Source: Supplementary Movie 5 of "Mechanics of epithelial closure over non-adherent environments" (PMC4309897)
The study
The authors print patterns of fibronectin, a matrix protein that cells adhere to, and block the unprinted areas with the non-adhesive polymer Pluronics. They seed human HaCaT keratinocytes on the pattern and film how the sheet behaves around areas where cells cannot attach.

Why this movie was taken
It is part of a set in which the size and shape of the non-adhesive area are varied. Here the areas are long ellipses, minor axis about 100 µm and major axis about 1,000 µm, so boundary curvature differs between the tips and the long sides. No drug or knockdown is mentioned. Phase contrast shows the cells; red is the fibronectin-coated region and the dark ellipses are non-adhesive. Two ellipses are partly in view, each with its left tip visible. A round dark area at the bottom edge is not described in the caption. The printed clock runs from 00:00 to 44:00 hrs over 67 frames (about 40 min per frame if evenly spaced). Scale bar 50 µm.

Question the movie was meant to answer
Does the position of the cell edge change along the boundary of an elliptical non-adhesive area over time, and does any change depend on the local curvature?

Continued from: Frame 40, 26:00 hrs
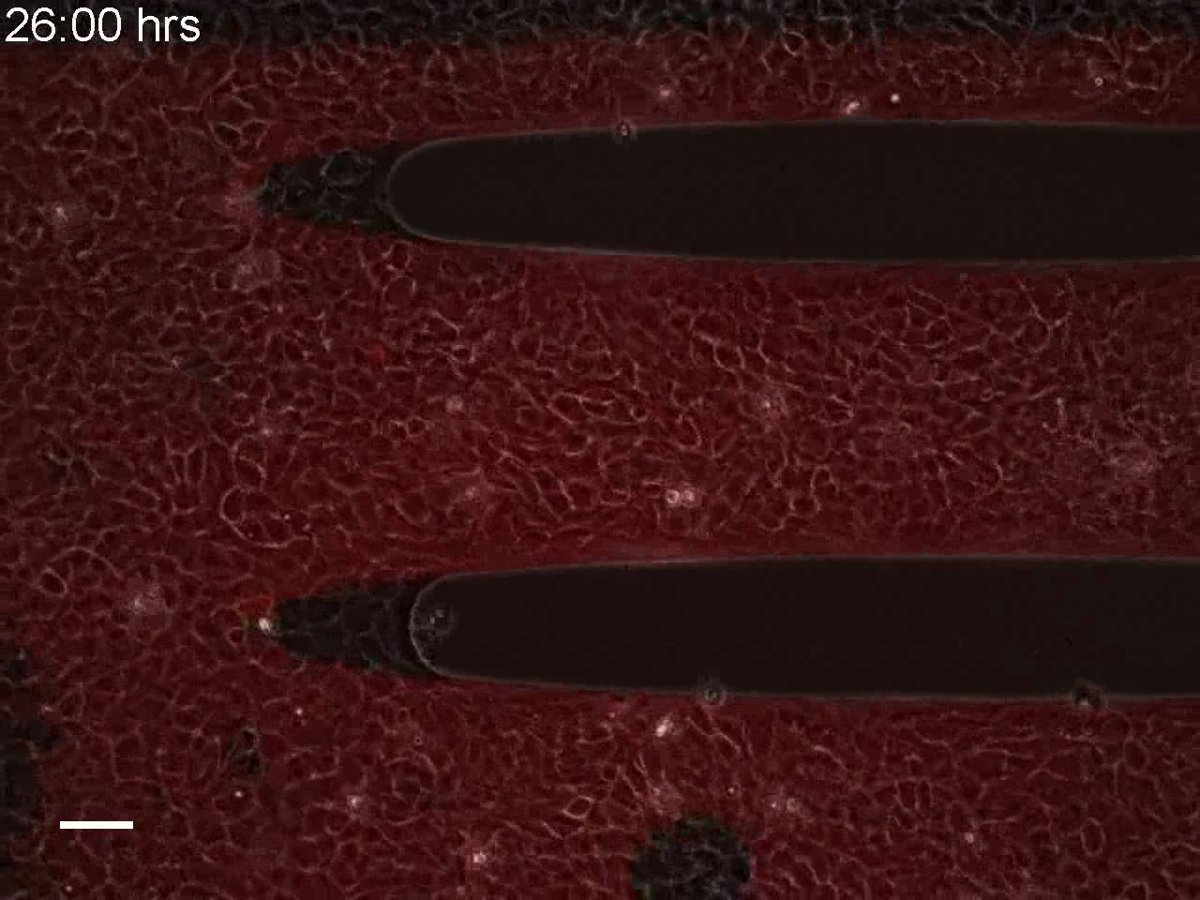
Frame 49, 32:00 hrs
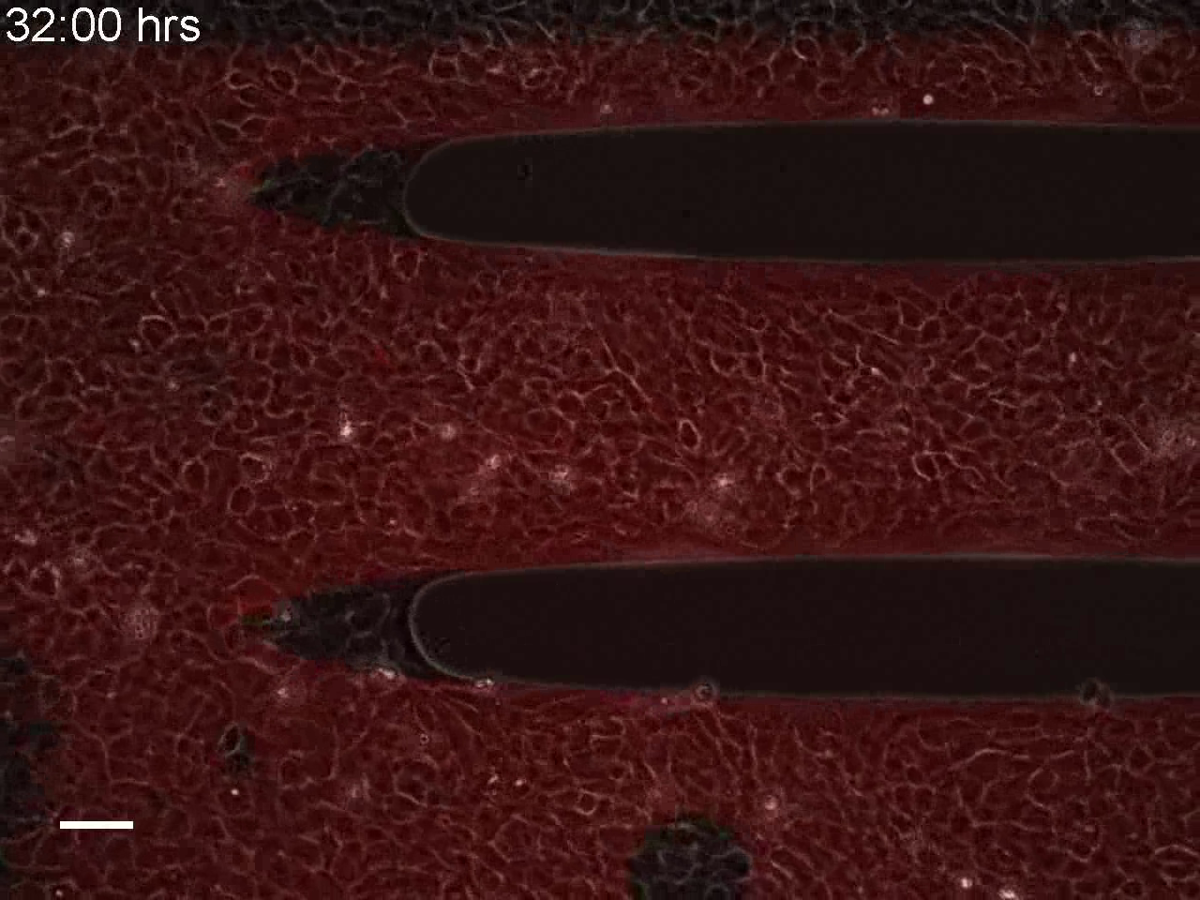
The lower suspended sheet now does what the upper one did: its front advances about 10 µm over Pluronics by 28:00, most of that in the first 40 minutes, then recoils to its 26:00 position by 32:00, its first clear retreat. With little or no adhesion beneath them, the bridge cells probably hold position only through a shifting balance between inward edge tension and backward pull from contracting cells and anchored neighbours. Either weaker edge tension or stronger contraction behind the front could cause recoil. The arc remains smooth and unbroken, so rupture is unlikely.

The upper front is still until 28:00, then gains about 11 µm, faster after 30:00, so its recoil was not the start of a collapse. One bridge advances while the other retreats, which points to local causes rather than a change in the whole culture. The long sides stay pinned and the round gap stays filled.

The refractile clump rests against the lower front during its advance, slides along it to the fibronectin margin by 29:20 and stays near it as smaller bright pieces, so it may be breaking up. Its departure overlaps the retreat, but nothing shows that it caused it.

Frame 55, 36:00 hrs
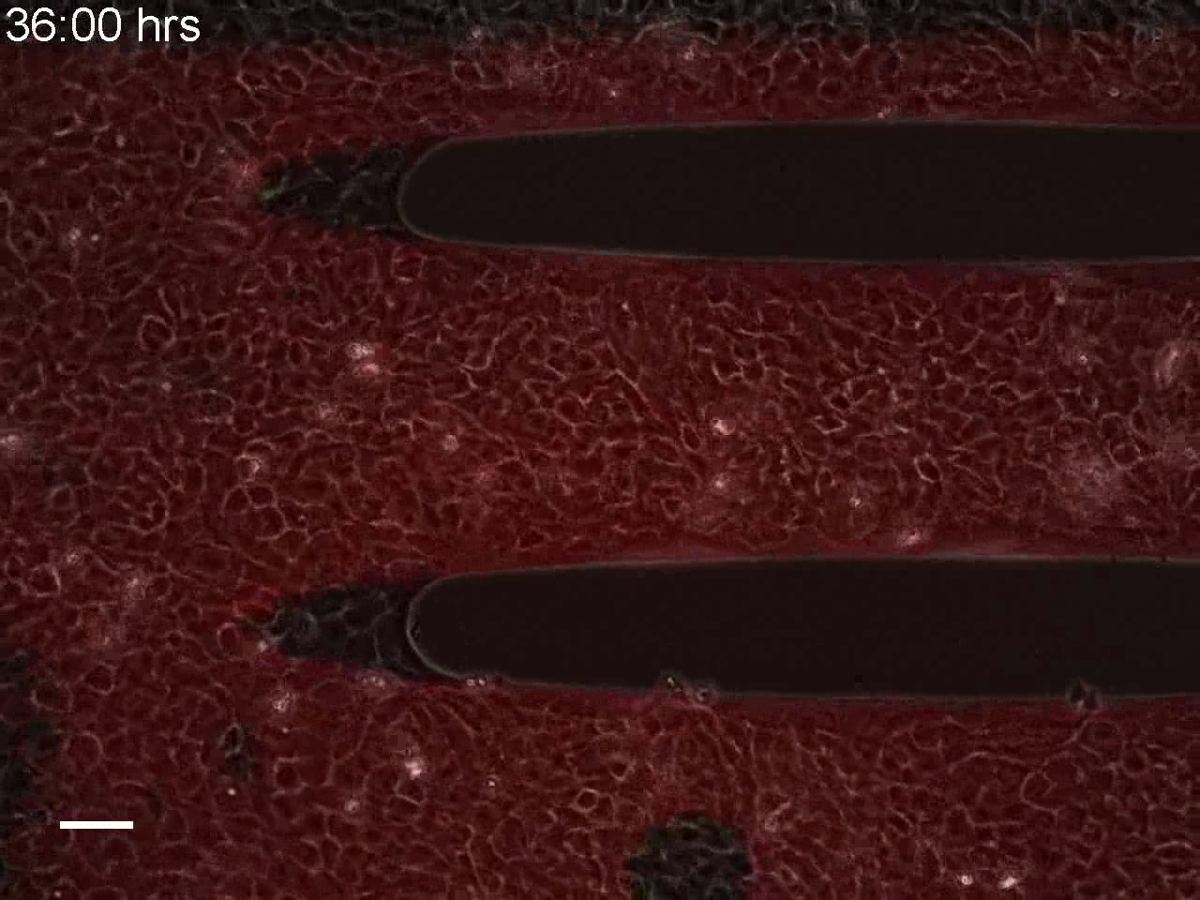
The suspended sheet at the upper tip now gives back part of its latest gain: its front holds until about 34:00, then slips back roughly 5 µm. The lower front stays within about 3 µm of its 32:00 position, so its earlier recoil has largely stopped rather than continuing into collapse. Both arcs remain smooth and unbroken while cell borders behind them keep rearranging. Small reversals at both tips fit bridge cells held by fluctuating tension between the curved edge and neighbours anchored on fibronectin, with little net inward pull left. The nearly straight sides stay pinned and the round gap stays filled.

Within the sheet, two touching refractile bodies appear between the tips at 34:00 and are still bright two hours later. Daughters of a division would usually have begun flattening by then, so extruded or loosely attached cells on top are at least as likely. Near the lower tip, a small bright body over the bridge disappears by 33:20, by flattening or loss.

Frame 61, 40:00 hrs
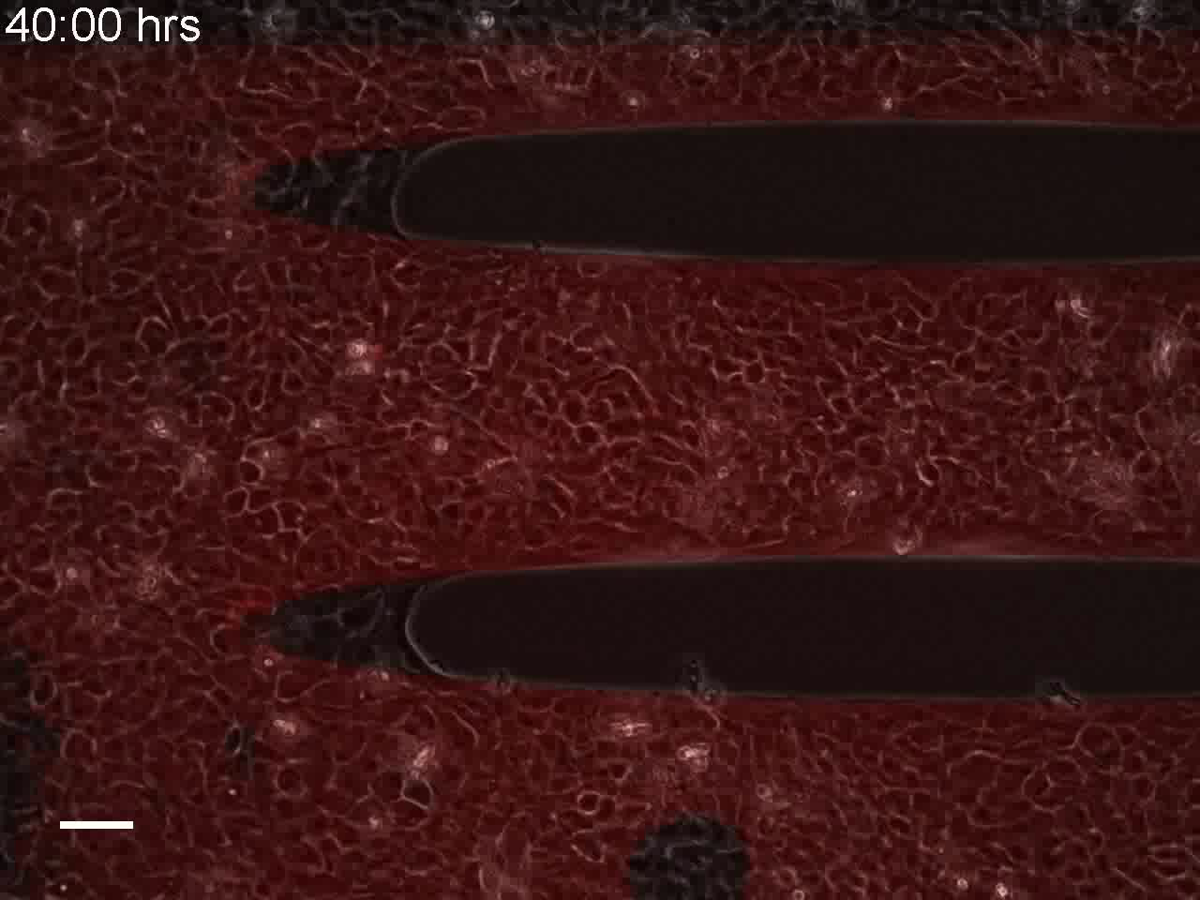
The two suspended sheets now differ: the lower front shows no net movement over four hours, while the upper creeps about 3 µm forward by 38:00 and then recoils about 7 µm by 40:00. The arc stays smooth and unbroken as it draws back, so the upper edge is not tearing; probably backward pull from stretched cells and their anchored neighbours is winning there for now. Cell borders in the lower bridge still change shape behind its steady arc, so that standstill is probably an active tension balance rather than inert cells. The long sides stay pinned and the round gap stays filled.

The two touching refractile bodies between the tips remain bright six hours after appearing, which makes newly divided daughters less likely and favours extruded or loosely attached cells. Two more refractile bodies appear separately between the lower ellipse and round gap by 38:40 and persist; mitotic rounding or extrusion is possible. On the lower ellipse's lower margin, one rounded body slides roughly 20 µm tipward, mostly after 39:20, without spreading, consistent with weak attachment.

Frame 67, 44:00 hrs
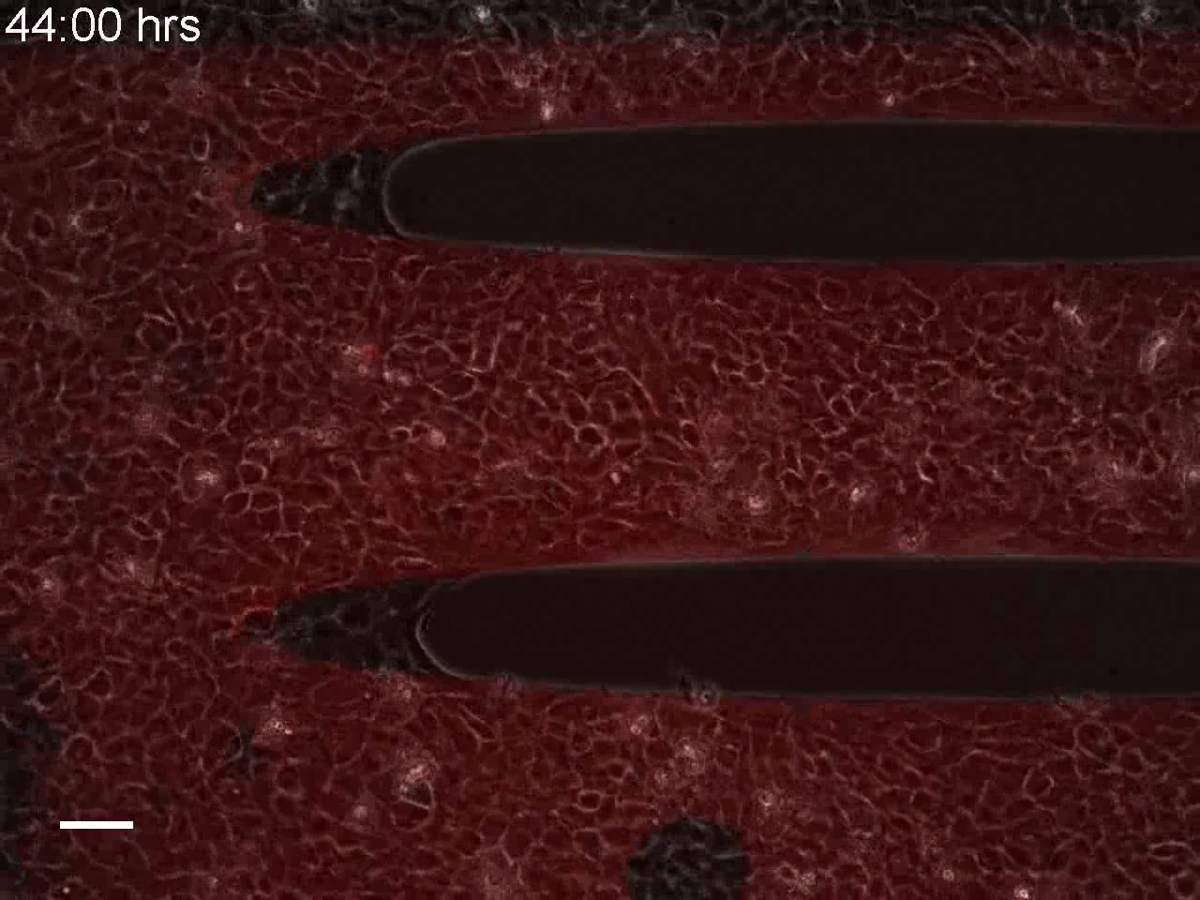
The suspended sheets drift in opposite directions: the lower front regains about 7 µm over Pluronics, mostly after 42:00, while the upper keeps slipping back, by a similar distance in small steps, so that it has lost about 14 µm since 38:00. Both arcs stay smooth, so the lower bridge's standstill was another temporary balance, with edge tension probably winning slightly there and backward pull in the upper one.

The touching refractile bodies between the tips fade by 41:20, through flattening or loss. Above the upper ellipse, a faint streak of a cell brightens at 42:00 and contracts to a compact spot by 43:20, when a second, separate rounded body is also visible nearby; division is possible but unproven.

By 44 hours, bridges of roughly 90 µm at the upper tip and 110 µm at the lower span only the narrow ends, while the long sides remain pinned. The edge advances only where it is strongly curved, but its pace, pauses and recoils do not follow curvature simply.

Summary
HaCaT keratinocytes behave here as a linked sheet, anchored by integrins to fibronectin and to one another by junctions. Pluronics gives cells beyond the boundary little to grip. Over the first three hours rounded cells flattened into the sheet or were lost, while its edge stayed near the boundary except at the small round gap, where one flank was already bridged by 01:20. From about 03:20, the cells at the ellipse tips advanced as smooth, concave arcs without visible lamellipodia, apparently suspended from anchored neighbours. The round gap, narrowing unevenly, closed by 12:00.

The tip fronts took turns to move and pause, slowing overall as their arcs broadened. From about 20:00 the upper front, and from about 26:00 the lower, shifted back and forth with little net gain. By 44:00, bridges of roughly 90 µm (upper) and 110 µm (lower) spanned the narrow ends, while the long sides had stayed pinned. Edge tension, probably from an actomyosin cable, opposed by stretched cells and their anchors would explain this. Phase contrast shows neither cable nor force here, and crowding may have helped. Companion movies of partly closed round gaps support tension: one reopens under blebbistatin, which blocks myosin, and another springs back within seconds where its edge is cut by laser.

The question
The edge position does change, and only where the boundary is strongly curved. Compare 00:00 with 03:20, 07:20, 26:00 and 44:00: both fronts move roughly 75–95 µm inward from the tips, while the nearly straight sides stay in place.

The answer is clear for where the edge moves, but only partial for curvature as the cause. At the tips, high curvature coincides with a narrow gap. The round gap helps separate these: it was about 80 µm wide, not much narrower than the ellipses, yet closed while their long sides did not. Faster closure at more concave edges is also known from other epithelial gaps (PMC4510701). Pace did not follow curvature simply, since similar arcs moved at different times.

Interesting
First, the round gap closed from a radius near 40 µm, yet the ellipse fronts stalled with tighter arcs, of roughly 25–30 µm. In companion movies a 100 µm circle closes, a 150 µm one closes partly and a 200 µm one stays open. So local radius alone does not decide whether the edge stops; curvature around the whole edge, or resistance from a long suspended bridge, may matter. I am moderately sure of the contrast, although the round gap is cropped at first. Filming short and long ellipses with the same tip radius together would test it.

Second, both fronts recoiled without breaking (upper, about 8 µm at 23:20–26:00 and about 14 µm at 38:00–44:00; lower, about 10–15 µm at 28:00–34:00). This suggests a fluctuating active balance. I am confident of these recoils, less of their cause. Imaging myosin and actin while the bridges move back and forth, cutting the edge by laser, or inhibiting myosin on the ellipses would test it.

Third, cells along the long sides appear to form a smooth band with faint outlines by 26:00, still present at 44:00. They may have flattened or aligned under tension along the edge. I am only moderately sure, because weak phase contrast could hide borders. Staining for E-cadherin, actin and focal adhesions would show their shape and anchorage.

